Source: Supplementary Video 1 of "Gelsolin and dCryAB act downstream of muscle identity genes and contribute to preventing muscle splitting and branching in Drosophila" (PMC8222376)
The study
The authors profile messenger RNAs being translated in subsets of embryonic body wall muscles, then study two genes encoding actin-interacting proteins, Gelsolin (Gel) and dCryAB, in the lateral transverse (LT) muscles.

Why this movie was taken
It belongs to live imaging of LT muscle formation around mid-embryogenesis, done in control embryos and in Gel null mutants (Gel9.3). The caption does not say which is shown; file order suggests the control, but this is unsure. Lms-Gal4 drives UAS-LifeAct-GFP, so green reports filamentous actin in LT muscles, normally LT1 to LT4 in each segment. Single panel on black; a cropped confocal volume whose position in the frame differs between the first and last images. Living embryos were manually aligned and imaged at 21 °C on an inverted confocal, every 3 min for 3–4 h according to the methods. No clock or scale bar is visible in the frames supplied.

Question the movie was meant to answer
How do the shape, number and actin signal of the labelled LT muscles change over time?

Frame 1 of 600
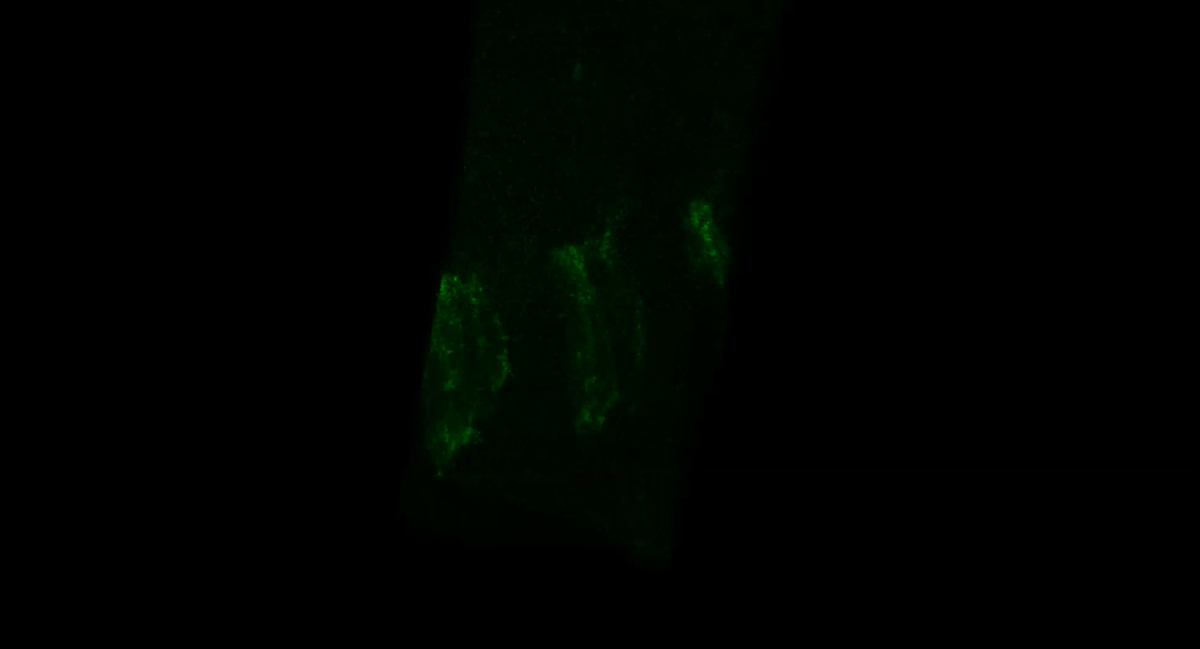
The labelled cells are lateral transverse (LT) muscles, which run dorsoventrally beneath the epidermis of each body segment. From other work, each begins as a founder cell whose identity genes, including lms, set its programme. The founder fuses with fusion-competent myoblasts to form a syncytium, stretches toward its attachment sites and anchors to epidermal tendon cells. Actin drives these steps, forming foci at fusion sites and protrusions at the growing tips, and later building sarcomeres. Gelsolin severs and caps actin filaments, so the experiment asks whether losing it alters LT shape, number or actin. The genotype here is uncertain.

At the start, the LT muscles are probably young myotubes still growing and fusing. LifeAct-GFP is weak and patchy, with no continuous fibres or striations, although low driver output this early would also make it faint. The labelled cells form three clusters, probably neighbouring hemisegments. Two are already elongated, with F-actin concentrated toward both ends, as expected if the tips are extending or exploring for attachment. The third is short and compact, either less advanced or only partly inside the imaged volume. Four separate muscles cannot yet be counted in any cluster: some strands touch, and others are barely labelled.

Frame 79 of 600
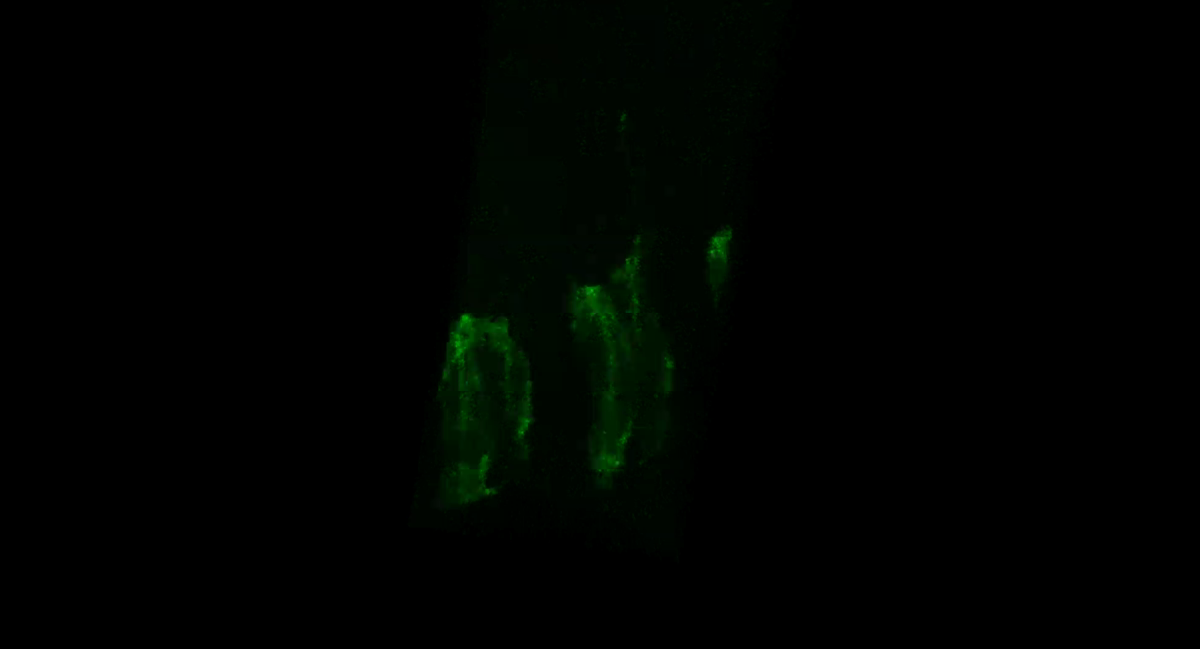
The LT myotubes are accumulating LifeAct-GFP while barely changing length, so this looks more like actin build-up and sorting of neighbouring cells than rapid extension. In the two elongated clusters, F-actin becomes clearer along the flanks and stays strong near the ends, where myotubes probably still probe for tendon cells. Rising lms-Gal4 output could explain part of the gain, since more reporter brightens cells without more filaments.

In one cluster, at least three strands now separate along their middles but meet in an arch at one end. The neighbouring cluster shows a clearer thin strand beside its thickest one, plus a faint outer strand. Separate myotubes are thus easier to resolve, though four cannot be counted securely. Their signal remains patchy, with no sarcomere pattern.

The clusters shift together, so the embryo is moving, not the muscles migrating. The compact third cluster shrinks at the volume's edge, which favours partial sampling over delayed development.

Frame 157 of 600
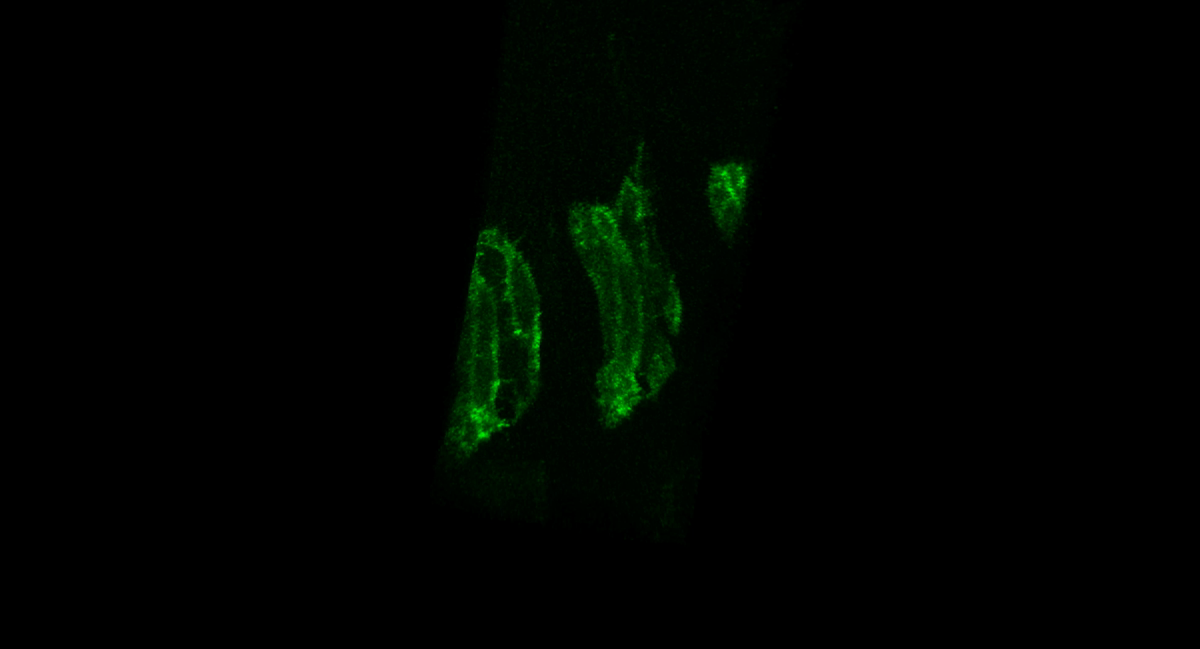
The LT myotubes are elongating faster than before and concentrating F-actin along their cortex. The middle cluster's main body gains roughly a sixth to a fifth in length relative to the imaged volume, which is itself drawn slightly smaller as the movie runs, so the growth looks smaller on screen. LifeAct-GFP increasingly outlines long, darker interiors, so parallel strands may be two edges of one myotube and do not necessarily represent separate muscles.

Actin stays densest at one end of each elongated cluster, probably where tips still probe for tendon cells. At the opposite end, one myotube of the middle cluster keeps a thin spike, resembling an exploratory protrusion. Near the dense end, its outer neighbour shows a broader body, partly separated by a dark gap, and a matching actin-rimmed gap opens at the same end of the edge-cropped cluster.

A small actin spot appears late at the end of an inner strand in that cluster; it could be a fusion focus or a myotube tip. The third cluster enlarges as the clusters drift together, consistent with more of it entering the volume. No striations are visible.

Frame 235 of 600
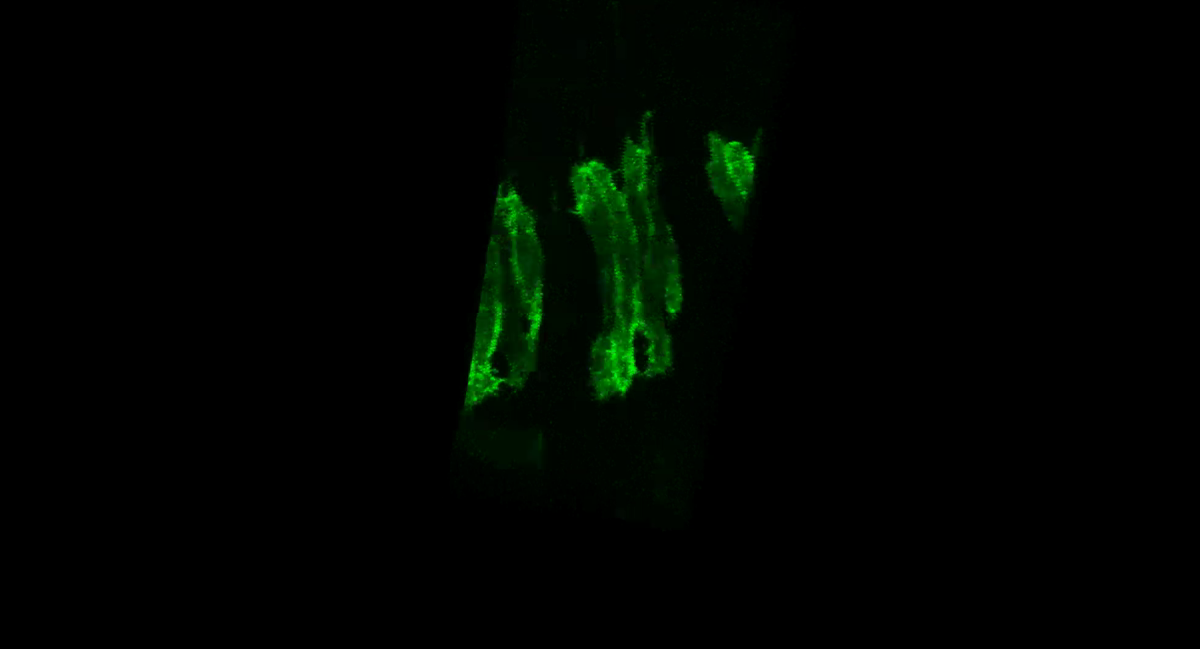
The LT myotubes are slowing their growth and consolidating their shapes: the middle cluster's main body lengthens by a further tenth at most, while F-actin strengthens along flanks and at broad, club-like ends. Such ends would suit myotubes enlarging their contact surface near attachment sites, but tendon cells are unlabelled.

In the edge-cropped cluster, the inner strand that ended in a spot now converges with the outer flank into a tapered point. This favours a myotube tip over a fusion focus, and suggests that the two strands outline one cell. Its other end briefly sends a thin process toward the middle cluster, gone by the current frame, as in exploratory probing.

The middle cluster's spiked myotube keeps its protrusion, and its body is now set off from its thicker neighbour by a notch. At the opposite end, actin rims a gap between adjoining myotubes. The third cluster resolves into two lobes, probably separate muscles. Comb-like edges are scan or encoding artefacts, not sarcomeres.

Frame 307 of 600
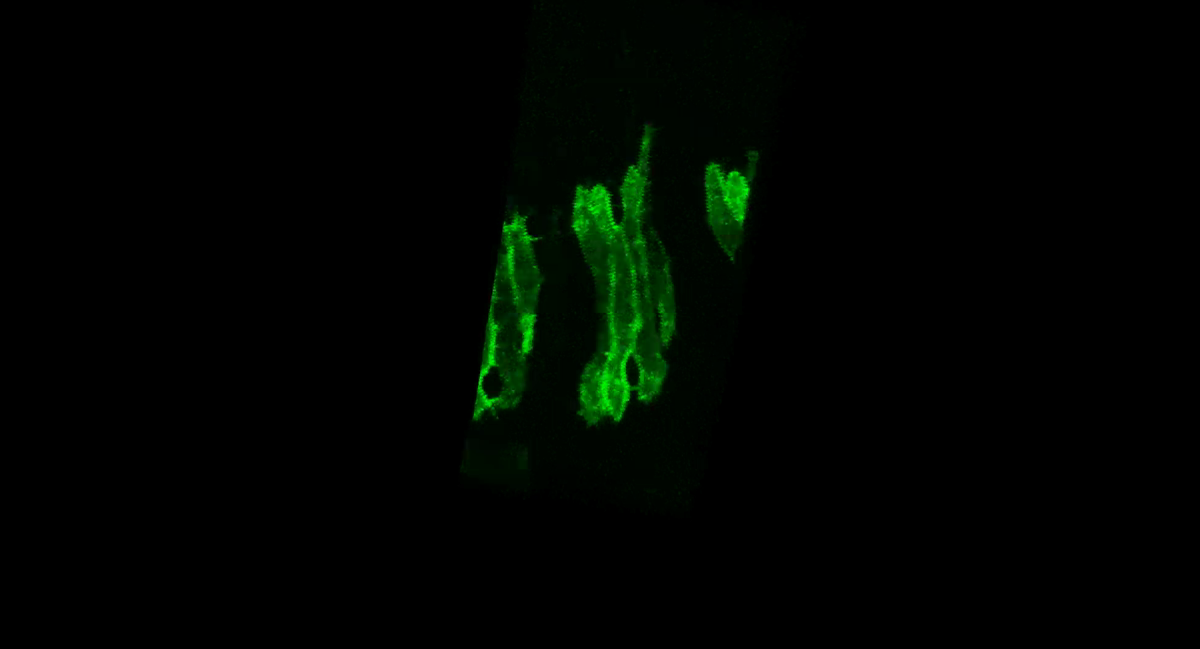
The LT myotubes have nearly stopped elongating and are now sharpening their boundaries. In the middle cluster, the cells drift together at almost constant length, while F-actin condenses from patches into continuous lines along the long axis. One line runs into the seam between two lobes at the club-like end, and the opposite end of the main body is now notched. That favours borders between adjacent myotubes over my earlier reading of two edges of one cell. With the spiked cell and the shorter outer one, four myotubes are now plausible, though not certain.

The spiked myotube's protrusion lengthens and thickens, as if exploration is giving way to a stabilised extension. Finer side processes on the edge-cropped cluster still come and go.

Both elongated clusters keep an actin-rimmed gap near the same end, so it is probably a repeated anatomical feature, perhaps an unlabelled cell or tracheal branch between the myotubes. A thin actin-containing bridge crosses the middle cluster's gap intermittently. No sarcomeres are evident.

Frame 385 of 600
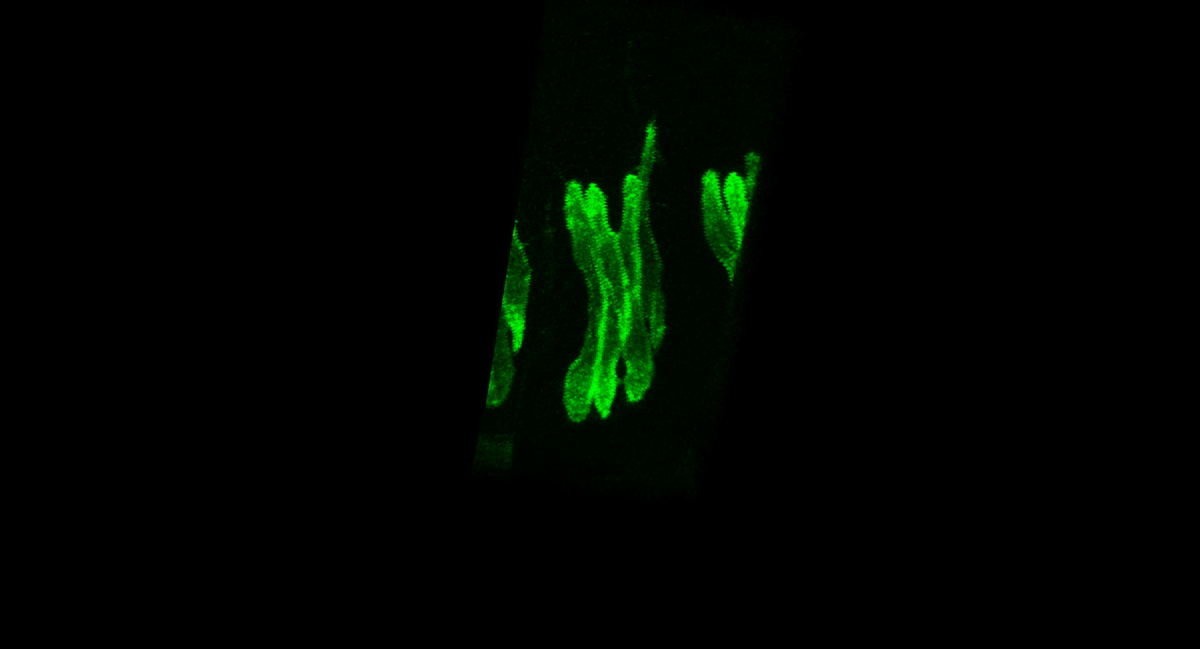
The LT myotubes are resolving into separate, smooth-ended muscles. The main bodies hardly elongate, as expected when exploratory tips give way to attachment, though tendon cells remain unseen. In LT muscles elsewhere, integrin signalling at the attachment suppresses tip filopodia as the ends round off (PMC6127725). In the middle cluster, the ragged club-like ends become rounded fingers, notches between neighbours deepen, and F-actin lies in continuous lines along the seams. The actin-rimmed gap narrows as the flanking myotubes draw closer, with the thin bridge still present.

The long protrusion is the exception: it reaches about a third farther past the third myotube's blunt tip than before, and seems to continue into the faint outer cell. It therefore needs reassigning from the third myotube. The outer cell is probably one offset muscle, reaching beyond its siblings at one end and stopping short at the other, which makes four muscles likely. LT4 would fit, but is a guess.

The pattern repeats nearby: the third cluster has two clearly split fingers plus a slim process, while the edge-cropped cluster has an actin-rich tip ending short of its neighbour. That cluster's other losses reflect drift out of the volume. No sarcomeres are evident.

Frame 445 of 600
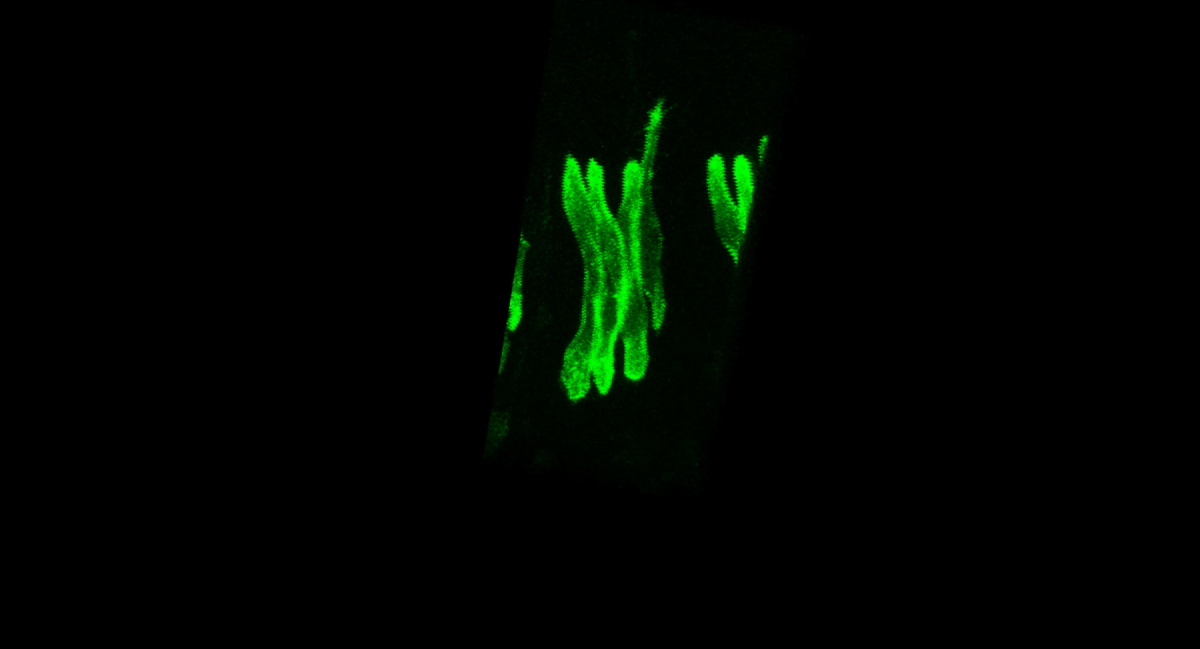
The LT muscles are separating at their ends while staying closely apposed along their middles, with only a few percent of lengthening. In the middle cluster, the cleft between the first two muscles deepens as their tips become slimmer fingers. At the opposite end, the thin bridge between the second and third muscles disappears late in the interval, opening the enclosed gap into a cleft. A transient contact between myotubes now seems the best reading of the bridge. The third muscle's end also narrows from a club to a rounded finger. The fourth muscle's short end, at first pressed against the third, comes free and leaves a narrow dark cleft. Such refinement would give each muscle its own attachment site, though tendon cells remain unlabelled.

The faint outer body now runs more clearly into the long projection, strengthening the case for four muscles, one offset. Fine, changing processes at its tip suggest it is still exploring, while its siblings' ends look settled.

F-actin remains strongest at tips and seams, probably as cortical actin in adjoining cells, without visible striations. The edge-cropped cluster's loss is drift, not regression.

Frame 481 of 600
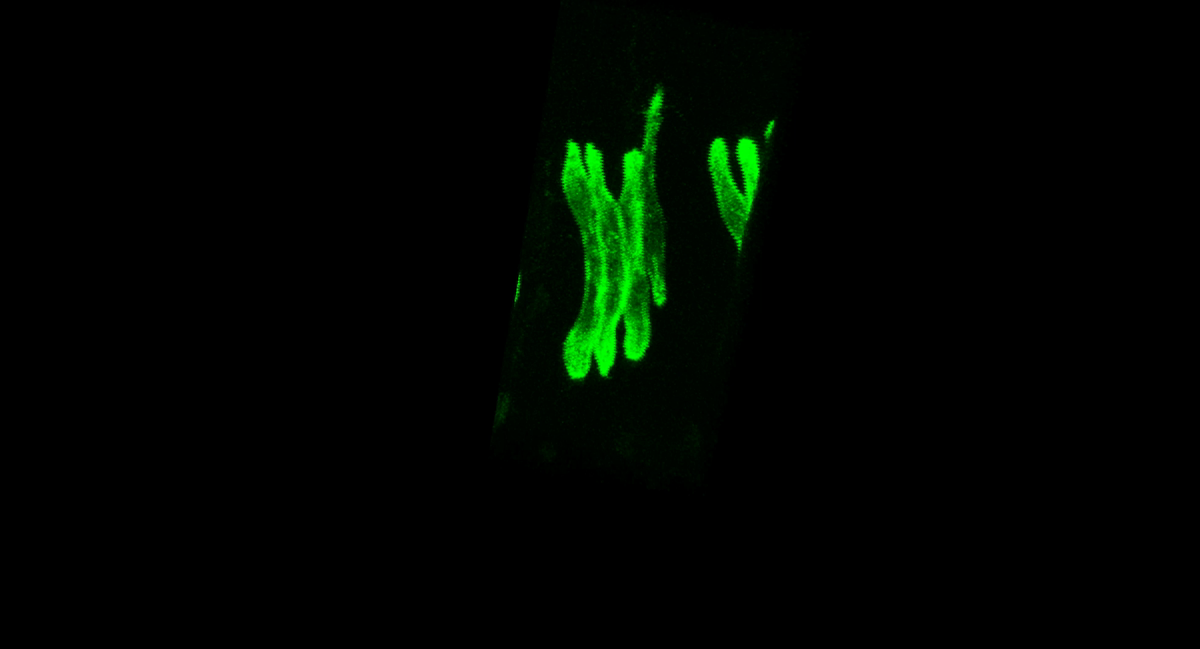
The LT muscles have settled into a nearly fixed arrangement. Over this interval the middle cluster moves as a unit and its length holds. Its bodies look a few percent shorter only because the whole imaged volume is drawn smaller by about the same amount, so this is not contraction, and none of the muscles twitches. Growth of the main bodies therefore seems over, and remodelling is confined to the ends. The first muscle's broad end smooths from ragged to rounded, and the fourth's short end becomes blunter and richer in F-actin, as would suit tips becoming anchored, though attachment itself is unseen.

The fourth muscle's long projection keeps its offset, with faint fine processes visible again near its tip, so some protrusive activity probably persists there. In the third cluster, the cleft between the two fingers opens slightly, echoing the earlier separation in its neighbour.

LifeAct-GFP still marks seams and tips over dimmer interiors, without striations, so contractile assembly is not yet resolvable.

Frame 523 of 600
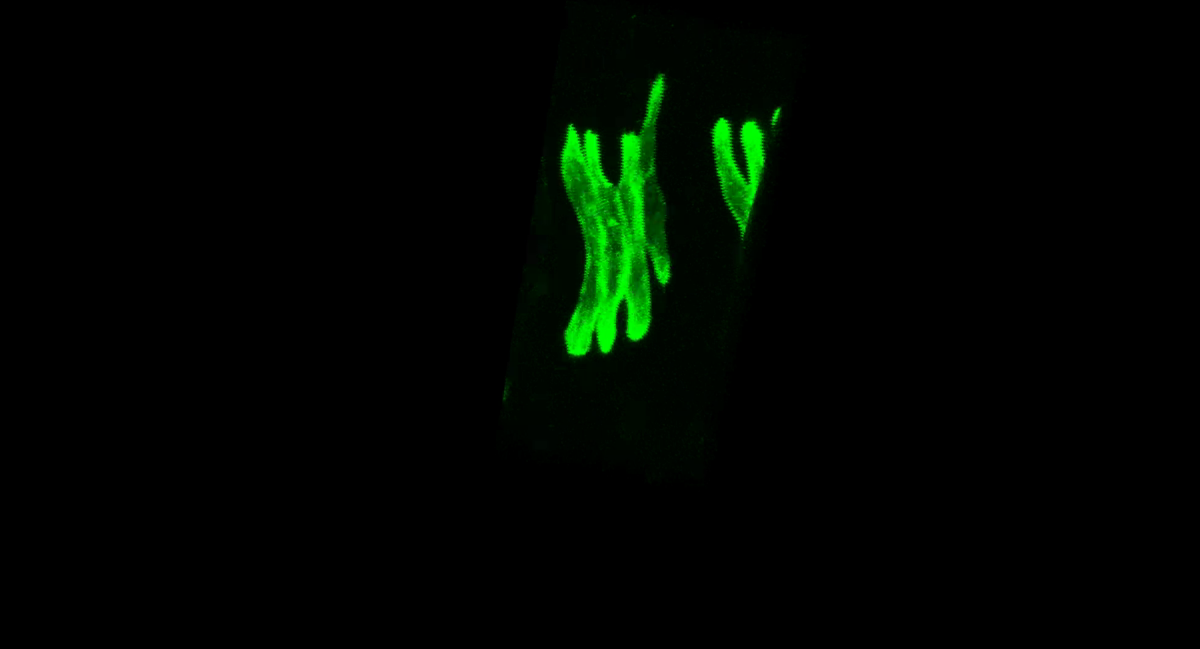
The LT muscles are past elongation and still tidying their ends and borders. The first three muscles of the middle cluster keep constant length; the slight shortening on screen matches the shrinking display of the whole volume. Their clefts hold their depth, while the second muscle's pointed end rounds off and the first's becomes blunt, with F-actin dense at both, as would suit settling attachment sites.

The fourth muscle changes most. The narrow cleft already separating its short end from the third muscle widens, and its flat, weakly labelled middle becomes better outlined. A constriction with a thin actin line now marks where the long projection joins this body. It is probably a fold or a waist, but could be a cell border, which tempers my confidence that this is one offset muscle. The projection's fine processes reappear briefly, then its tip looks smoother.

A small actin spot persists inside the second muscle, perhaps a late fusion focus. Striations remain absent.

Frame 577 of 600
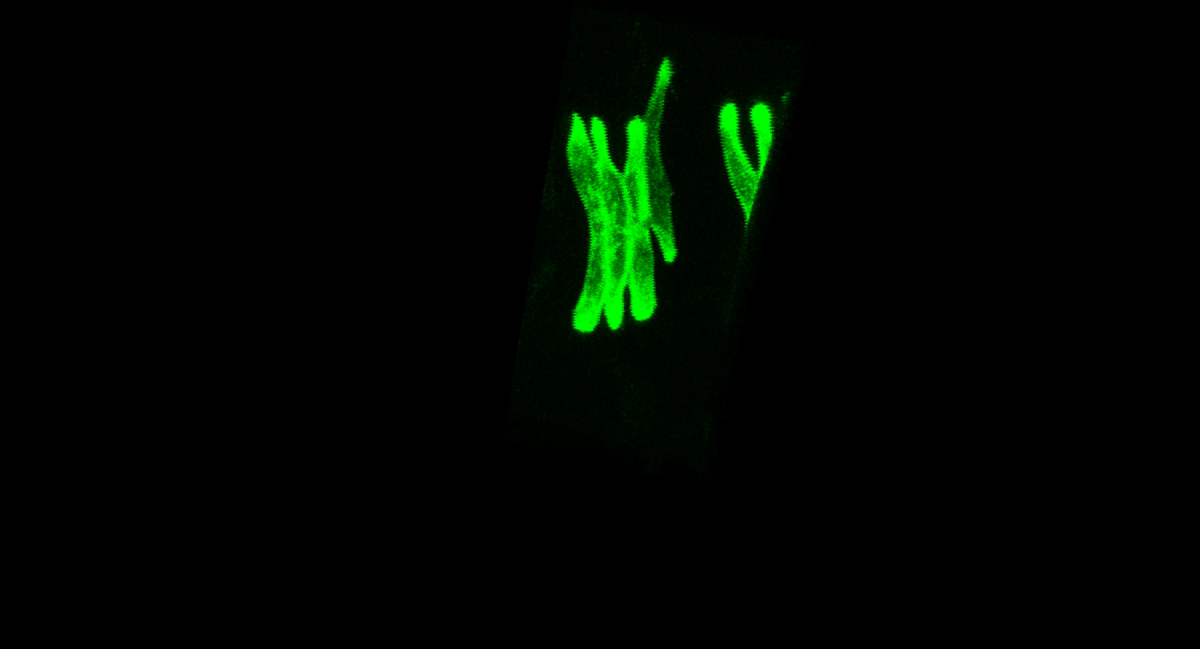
The LT muscles are holding their arrangement, and the fourth now looks more like one continuous cell. The constriction and actin line between its long projection and flat body fade early in this interval, leaving an unbroken outline. This favours a fold or waist over a cell border and strengthens the case for four muscles, one offset. A fine process appears briefly at the projection's tip, but F-actin then stays concentrated in a rounded end, so exploration is probably waning.

The second muscle's actin spot lasts through the first half, then can no longer be picked out. A fusion focus dissolving would fit, though brighter, grainier surrounding signal could hide it.

The muscles neither lengthen nor measurably shorten: most of their slight loss on screen follows the shrinking display of the whole volume, and no twitch appears. In the third cluster, the fingers spread slightly. Interior LifeAct-GFP rises in the first two muscles, from more filaments or more reporter, but striations remain unresolved.

